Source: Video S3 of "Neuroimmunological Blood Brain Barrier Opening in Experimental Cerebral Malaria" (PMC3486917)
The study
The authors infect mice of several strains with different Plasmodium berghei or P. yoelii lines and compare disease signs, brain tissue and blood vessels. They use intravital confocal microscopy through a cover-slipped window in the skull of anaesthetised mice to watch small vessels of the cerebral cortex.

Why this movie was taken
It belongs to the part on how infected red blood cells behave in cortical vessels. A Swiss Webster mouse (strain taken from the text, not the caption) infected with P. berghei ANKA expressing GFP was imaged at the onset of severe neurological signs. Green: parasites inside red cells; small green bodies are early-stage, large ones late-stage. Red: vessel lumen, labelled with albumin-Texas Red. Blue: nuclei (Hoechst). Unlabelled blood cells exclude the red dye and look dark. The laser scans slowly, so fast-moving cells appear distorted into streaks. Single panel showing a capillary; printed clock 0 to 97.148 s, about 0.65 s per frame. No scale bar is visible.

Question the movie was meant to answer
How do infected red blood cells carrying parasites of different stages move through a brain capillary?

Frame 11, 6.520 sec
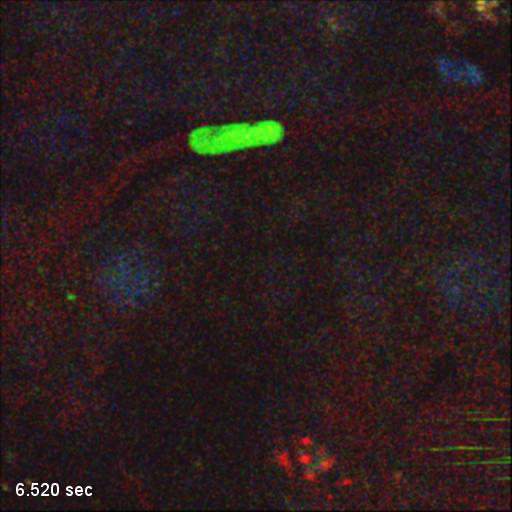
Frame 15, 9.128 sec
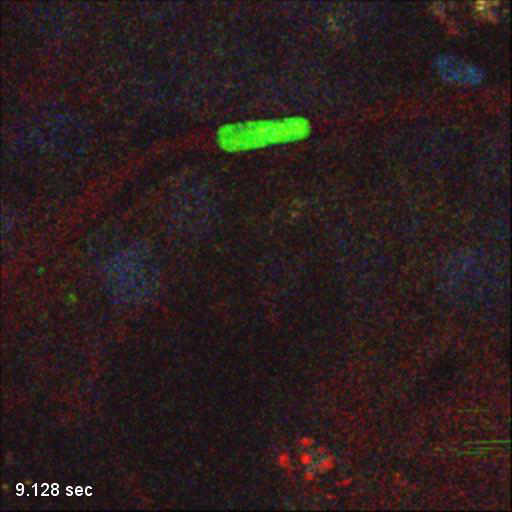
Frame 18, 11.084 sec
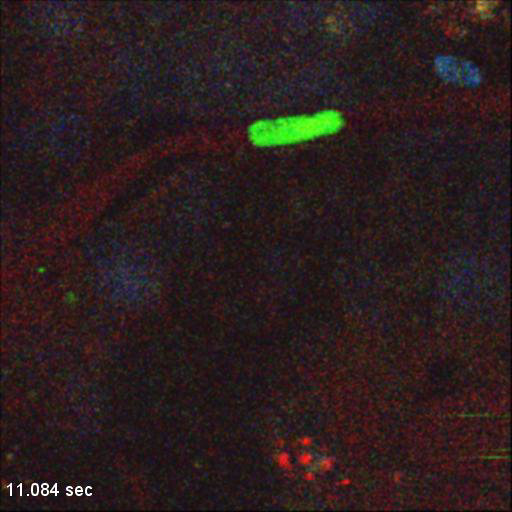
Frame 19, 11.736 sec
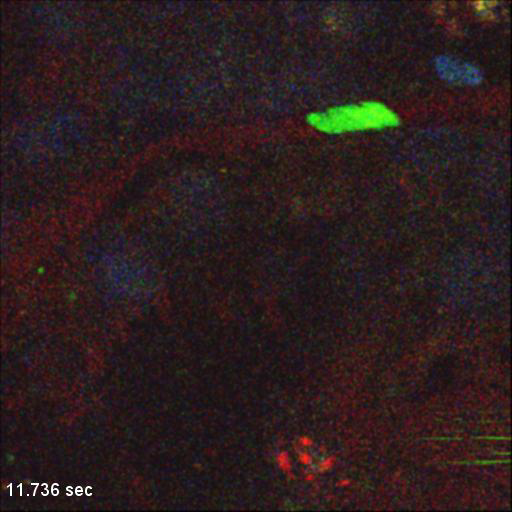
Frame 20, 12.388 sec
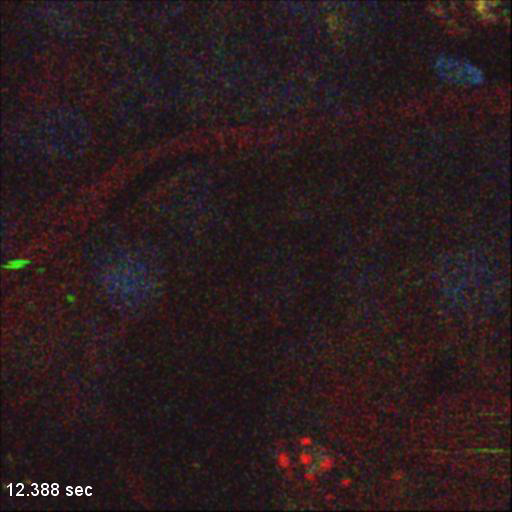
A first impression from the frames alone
Slowed cells first stop where their rears line up, but let go where their fronts line up. Seen: rods 1 and 2 and both lobed cells differ about twofold in GFP length. When first sighted sharp (frames 11, 51, about 101-103, 137), their trailing ends lie close together while their fronts are spread out. Just before they leap (frames 18, 56, 124, 139), their fronts cluster and their rears are spread out. Inference: a cell shoots round the bend, brakes once its body is inside a resistive segment, and is freed when its front reaches a fixed point. Release set by the front suggests a mechanical exit, such as the lumen widening. If adhesive patches held the cell, release should depend on its last contact, usually the rear. The notes report the shared release point but not this switch from rear to front. Only four cells show it, sampling is every 0.65 s, the tissue shifts slightly near frame 51, and the GFP front can lag the host-cell front.

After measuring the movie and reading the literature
Slow infected cells speed off near one spot
Three of ten large infected-cell passages in one mouse brain capillary crept through the same stretch and then shot off with their fronts near the same place, but the film is too coarse and the cells too few to show that the front, rather than the rear or the blood flow itself, sets them free.

The proposed switch, cells braking where rears align and leaving where fronts align, is not established: it rests on four cells and no version of it reaches significance. What is solid is smaller. Three of ten large infected-cell events in this capillary crept through the same stretch for seconds and then leapt away.

I registered every frame and measured each cell's ends along the vessel. With the reader's own frames the numbers reproduce: at first sighting rears span 33 px and fronts 78; before the leap fronts span 31 and rears 72. But the release frames follow different rules. Rod 1 is scored before a 61 px step, the second lobed cell after steps of 47 and 62. One consistent rule gives front and rear scatter of 38 and 33 px; two others give 19 and 33. The second lobed cell never creeps. The three that do favour fronts (SD 8.6 against 24, p=0.32), yet depending on the frame that ends cell A's creep, a shared front point or a shared rear point fits the 0.65 s sampling. Braking is only a first sighting, because cells cross the bend unseen.

A local tight stretch is the best explanation, at about even odds. The dye-filled lumen widens modestly close to where the fronts let go, and no other infected cell moves elsewhere in the vessel while one creeps. Several findings count against it. The bend upstream is narrower. Part of the slow zone is wide. Seven of ten large events did not creep, four of them larger than cell A. Cell A dawdles again downstream. A flow-wide cause is a serious rival: in Video S6 a whole train of cells creeps and restarts at once, and plasma dims in three branches. Adhesion at the rear is disfavoured, not excluded. The cause remains untested, as neither cell stiffness nor the lumen in three dimensions was recorded.

The paper reports the slow squeeze and its speed and shows stills in Fig 3, without a release point; Figs S1 and S2 show other vessels in which flow changes speed. The nearest work I opened, a simulation of a neutrophil in a constriction, already describes slow entry and a velocity peak past the throat (PMC3603890). Slit theory treats front and rear stages (PMC10673488), and fixed stalling sites are known in mouse cortex (PMC11537984).

So this is a new instance of a familiar behaviour, with the front/rear switch left as a suggestion. Fast line scans of many cells with a membrane dye and a three-dimensional lumen map would settle it.

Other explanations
1. Flow-wide throttling from outside the field (about 30%). For: in Video S6 cells spread along a vessel creep together from frame 15 and restart together at frame 29 whatever their position; plasma brightness in all three branches falls from 125-146 to 71-107 meanwhile. It would also explain why larger cells pass S3 fast at other times. Against: 3 creeping cells leap at a similar place; plasma does not clearly dim ahead during rod 1 (14.3 vs 15.5-15.7) or A (14.2 vs 14.5-15.2), though it does during rod 2 (9.5 vs 14.5, n=6); the lower-right vessel keeps streaking.
2. Adhesive release at the last contact, usually the rear (about 10%). For: a shared rear point at 252-270 fits if A is scored at frame 123. Against: rears scatter more (SD 24 vs 8.6, n=3, p=0.32), and the motion is a creep, not a stop. Not excluded.
3. Frame choice and unequal lengths alone (about 10%). For: if rears agree, fronts must differ by cell length; cells cover 25-200 px between frames; one consistent rule removes the effect. Against: fronts are tighter in 8 of 12 choices.
4. Tissue drift or segmentation: rejected; shifts are measured and removed, rod edges are stable to threshold.

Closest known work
Nearest: PMC3603890 (opened, passages read): simulated neutrophil in a constricted channel spends most of its passage in the upstream half and has a velocity peak when it passes the throat; leading and trailing ends are plotted. Same: mechanical creep then leap, without wall friction. Different: simulation, other cell type. Left as new: only the comparison of fronts and rears between infected cells of different length in a living capillary, which is unproven here.
PMC3486917 (source, passages read): same movie and slow squeeze; no front/rear analysis.
PMC10673488 (opened, passages read): theory of a droplet crossing a slit, in stages set by front entry and exit. No vessel or malaria.
PMC11537984 (opened, passages read): blood cells stall near pericyte somata where mouse cortical capillaries narrow. Same: fixed stalling sites. Different: Alzheimer model, no front/rear timing.
PMC5723316 (opened, passages read): red cells squeezing through constrictions and small capillaries, calcium response; no front/rear release found.

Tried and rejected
Speed against front or rear position across cells: too little overlap between the rods and A for a collapse. Row-by-row shear as instant speed: biased by vessel tilt for slow cells. Plasma brightness as a flow gauge in S3: too noisy. Tracking dark uninfected cells in the S3 kymograph: not resolved, although the same kind of plot shows them in S6. Repeated frames: none (smallest frame difference 8.1).

